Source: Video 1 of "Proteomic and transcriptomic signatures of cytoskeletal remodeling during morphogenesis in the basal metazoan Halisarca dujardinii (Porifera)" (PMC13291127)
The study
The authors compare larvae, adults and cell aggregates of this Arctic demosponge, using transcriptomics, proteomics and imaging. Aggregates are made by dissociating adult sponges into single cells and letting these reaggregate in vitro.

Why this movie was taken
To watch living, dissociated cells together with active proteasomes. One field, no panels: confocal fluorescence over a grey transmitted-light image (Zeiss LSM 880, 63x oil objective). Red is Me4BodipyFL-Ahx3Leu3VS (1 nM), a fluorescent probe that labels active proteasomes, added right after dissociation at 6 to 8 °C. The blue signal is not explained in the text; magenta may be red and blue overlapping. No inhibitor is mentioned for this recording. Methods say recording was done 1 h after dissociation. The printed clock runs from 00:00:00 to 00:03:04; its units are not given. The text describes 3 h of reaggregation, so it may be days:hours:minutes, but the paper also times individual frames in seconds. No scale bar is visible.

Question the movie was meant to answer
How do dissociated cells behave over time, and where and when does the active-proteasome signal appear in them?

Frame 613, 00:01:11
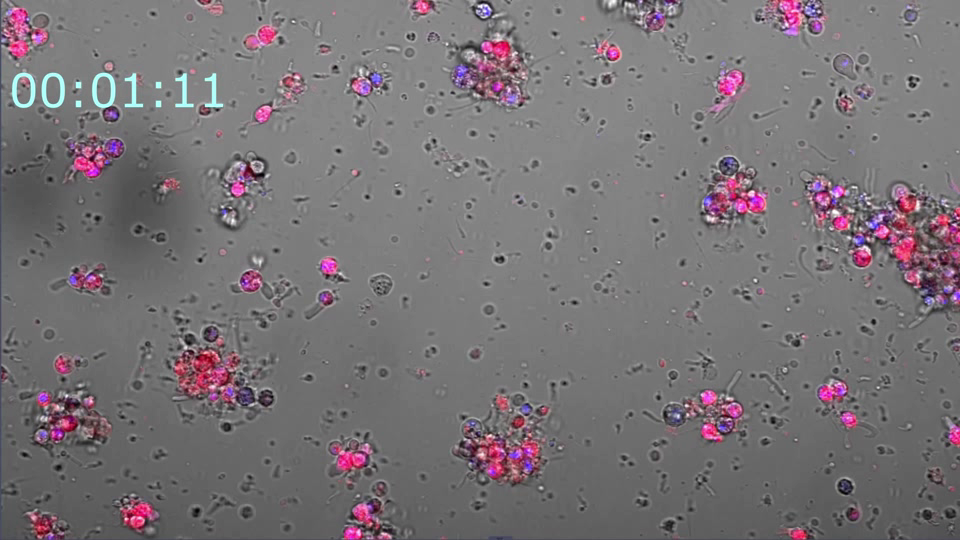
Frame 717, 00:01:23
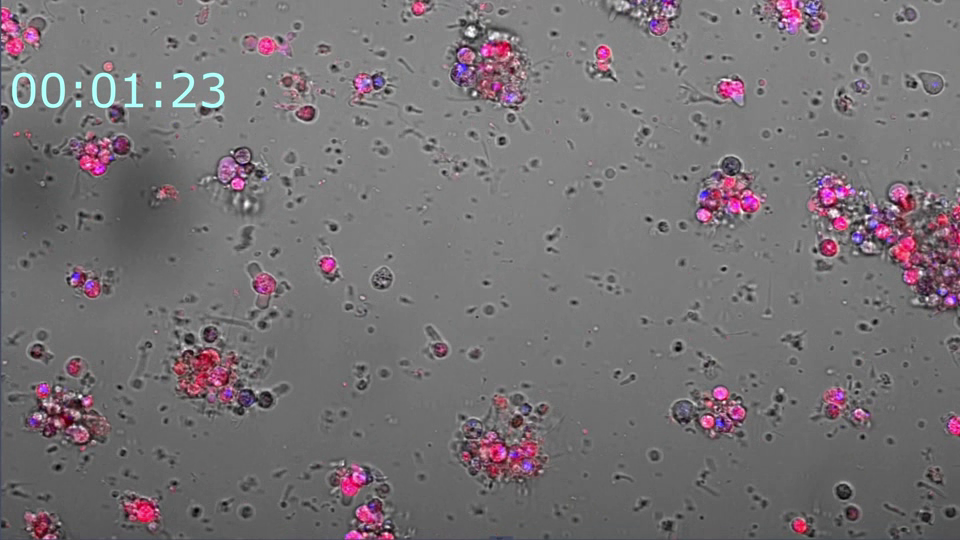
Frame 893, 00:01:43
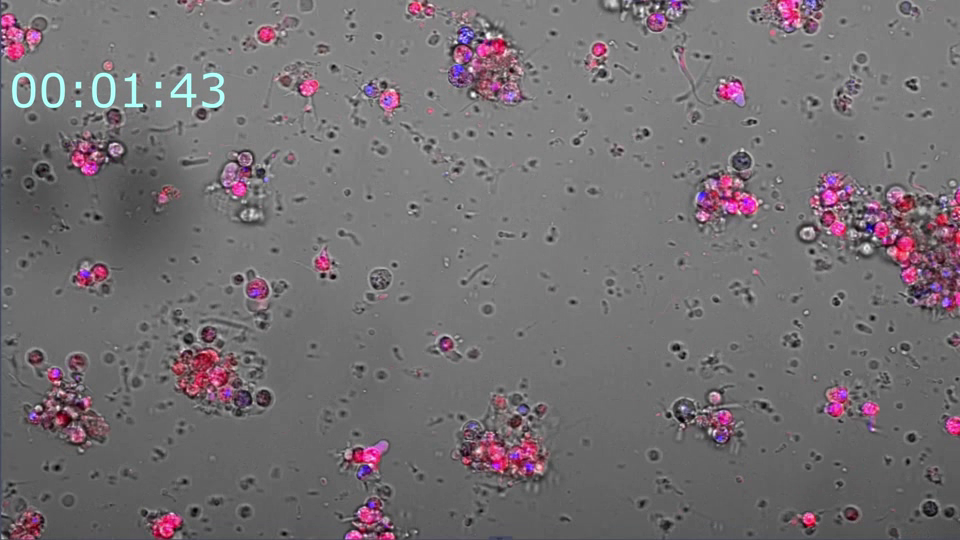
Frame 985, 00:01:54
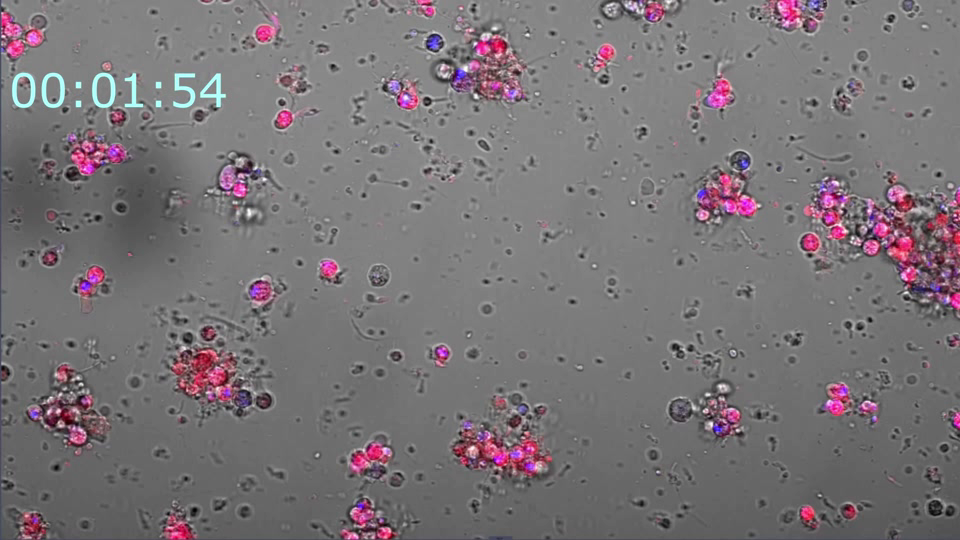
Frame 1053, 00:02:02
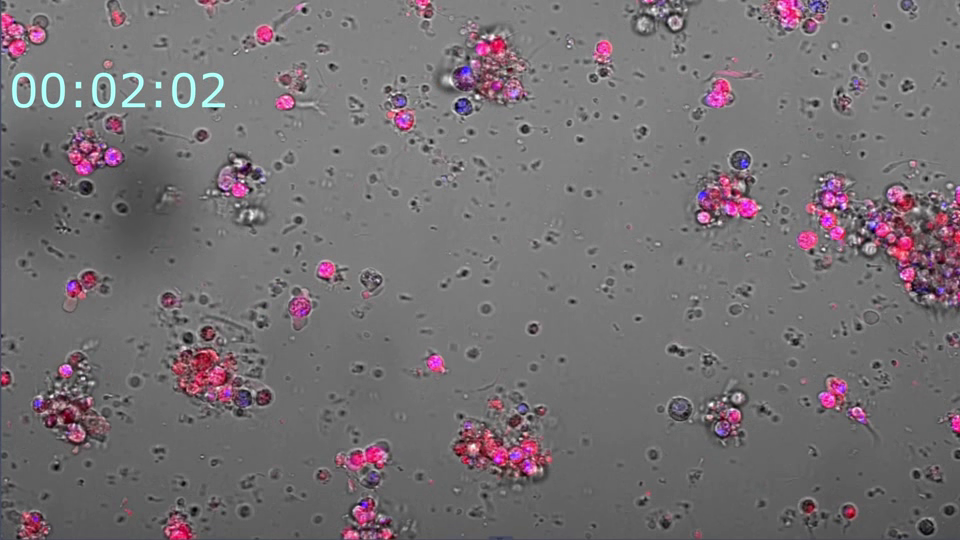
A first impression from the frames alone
Long, mobile processes carry the proteasome probe and often the second signal. Seen: several cells bear long, thin, curving processes with faint to clear probe signal. They loop, straighten, fan out or bridge a gap between frames. Many other processes, including those on the unlabelled swimming cell, show no such signal. Inference: these may be flagella containing labelled proteasomes, or a separate class of cytoplasmic extension resembling a flagellum. The first would place proteasomes inside a moving appendage; the second would mean that two kinds of process are mixed in the movie. Out-of-focus light or probe on the membrane could also explain it.

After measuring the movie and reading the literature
Moving sponge-cell arms light up with proteasome dye
In three sponge cells re-gathering after being separated, thick bending arms carry the red proteasome dye and a blue signal on and off; the source paper already describes such arms as pseudopodia with active proteasomes, and nothing here shows that they are flagella.

The control that matters most is missing: no inhibitor-treated or inert-dye recording was found, so whether the red in these processes marks active proteasomes is untested.

What is seen is solid for three cells. Each bears a long, mobile process that fluoresces at some times and not at others: process A in 52 of 77 images, B in 43 of 77 and C in 26 of 70, the last two being upper estimates. A reads 61 red and 48 blue levels at frame 1135 against a clipped background of zero. It is dark at 1378-1489 and lit again at 1516-1585. A bright swimmer with an unlit process of similar width (one case) argues against simple glow from a body.

The first reader offered labelled flagella or a separate class of cytoplasmic extension. The second is better supported. A slow scan of a beating flagellum should be brightest at its two turning edges. In A, 0 of 47 images show this; a simulated envelope was detected at 5 px separation or more, though not at 4 px. B branches and later forms a bead on a thin neck. B and C were not put through the edge test, B's bead is brighter toward one edge, and choanocyte flagella exist in this sponge, so flagella are not excluded.

Why the signal switches on and off is not known. Movement through a thin optical section is the simplest idea, but A's grey contrast and body red do not clearly change when it lights up, so real filling is possible.

The blue is identified by Fig S6A as Hoechst. Relative to red it is higher in the process than in the body in 50 of 52 images of A and 20 of 26 of C, but in only 3 of 43 of B, where the body chosen may be the wrong cell. A DNA dye is not expected along a pseudopod, so dye background, autofluorescence or overlap may contribute to both colours.

The source paper already reports the finding: "elongated pseudopodia containing active proteasomes" with fluctuating signal, process A in Fig 3A, and an actin- and probe-positive thin process in Fig S6B. Its bortezomib data seen are a gel and aggregate shapes. Elsewhere, such probes are checked by inhibitor pre-incubation, and a review reports a 20S subunit along primary cilia but none detected in Chlamydomonas flagella. What remains is descriptive: blue enrichment in two cells, one long dark interval and one bead. An inhibitor-pretreated recording with tubulin and actin staining would settle it.

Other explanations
1. Flagella carrying proteasomes, about 10%. For: adult choanocytes have long flagella (Fig 2); a slow scan of a beating flagellum could look broad and forked, as swimmer processes do; B's neck-bead-V fits. Against: no central dip in A (B and C not tested this way), static shape in part of A's record, bead rounding in B.

2. Non-specific fluorescence (free dye, autofluorescence, overlap) inside real pseudopodia, about 15% as the main cause of the red; not excluded by any control. For: the blue is named Hoechst in Fig S6A, which should mark DNA, yet it is raised relative to red in A (50 of 52 images) and C (20 of 26); red and blue covary along A1135, A1201, C853 and C1234 (r 0.75-0.91). Against: not raised in B (3 of 43).

3. Out-of-focus glow or chroma smear from the body, about 3%. Against: detached patches; body red and lit area in A uncorrelated (r 0.08); 1 of 1 bright swimmer has an unlit process.

4. Channel misregistration by motion, about 2%. Against: red, blue and grey outline coincide in A's static images 1516-1585.

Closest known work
Nearest: PMC13291127 (opened, source): same movie and same process A, already read as pseudopodia with active proteasomes and fluctuating signal. Left over: the blue enrichment in A and C, the long dark interval of A, the bead in B; all descriptive and without a control.
PMC4901515 (passages read): review; 20S subunit PSMA5 along the whole primary cilium, no proteasome components detected in Chlamydomonas flagella. Bears on the flagellum rival; no activity probe in processes.
PMC6710370 (passages read): Bodipy vinyl-sulfone probes in living cells with epoxomicin pre-incubation to measure non-specific binding; that control is missing here.
PMC8380372 (passages read): dissociating Oscarella choanocytes lose the collar, gain F-actin protrusions and keep a flagellum, so both process types can coexist; no proteasome probe.
PMC8235796 (passages read): H. dujardinii reaggregation stages; no process or probe data in those passages.

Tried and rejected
Body glow as the source: disfavoured. Beating-flagellum envelope: disfavoured for A by the dip test with its simulated control; not tested on B or C, and blind below 5 px. Blue enrichment as a general rule: withdrawn, since B shows the opposite. Focus shift from grey contrast: no clear change (r -0.33). The call-6 ratios took the strongest red and blue separately near the line, so they were replaced by the same-mask test of a check. Several call-6 traces missed their process and were redrawn. Scale bars in Fig 3A and S6A disagree when carried to the movie, so sizes stay in pixels. Literature searches for labelled protrusions found no closer case.

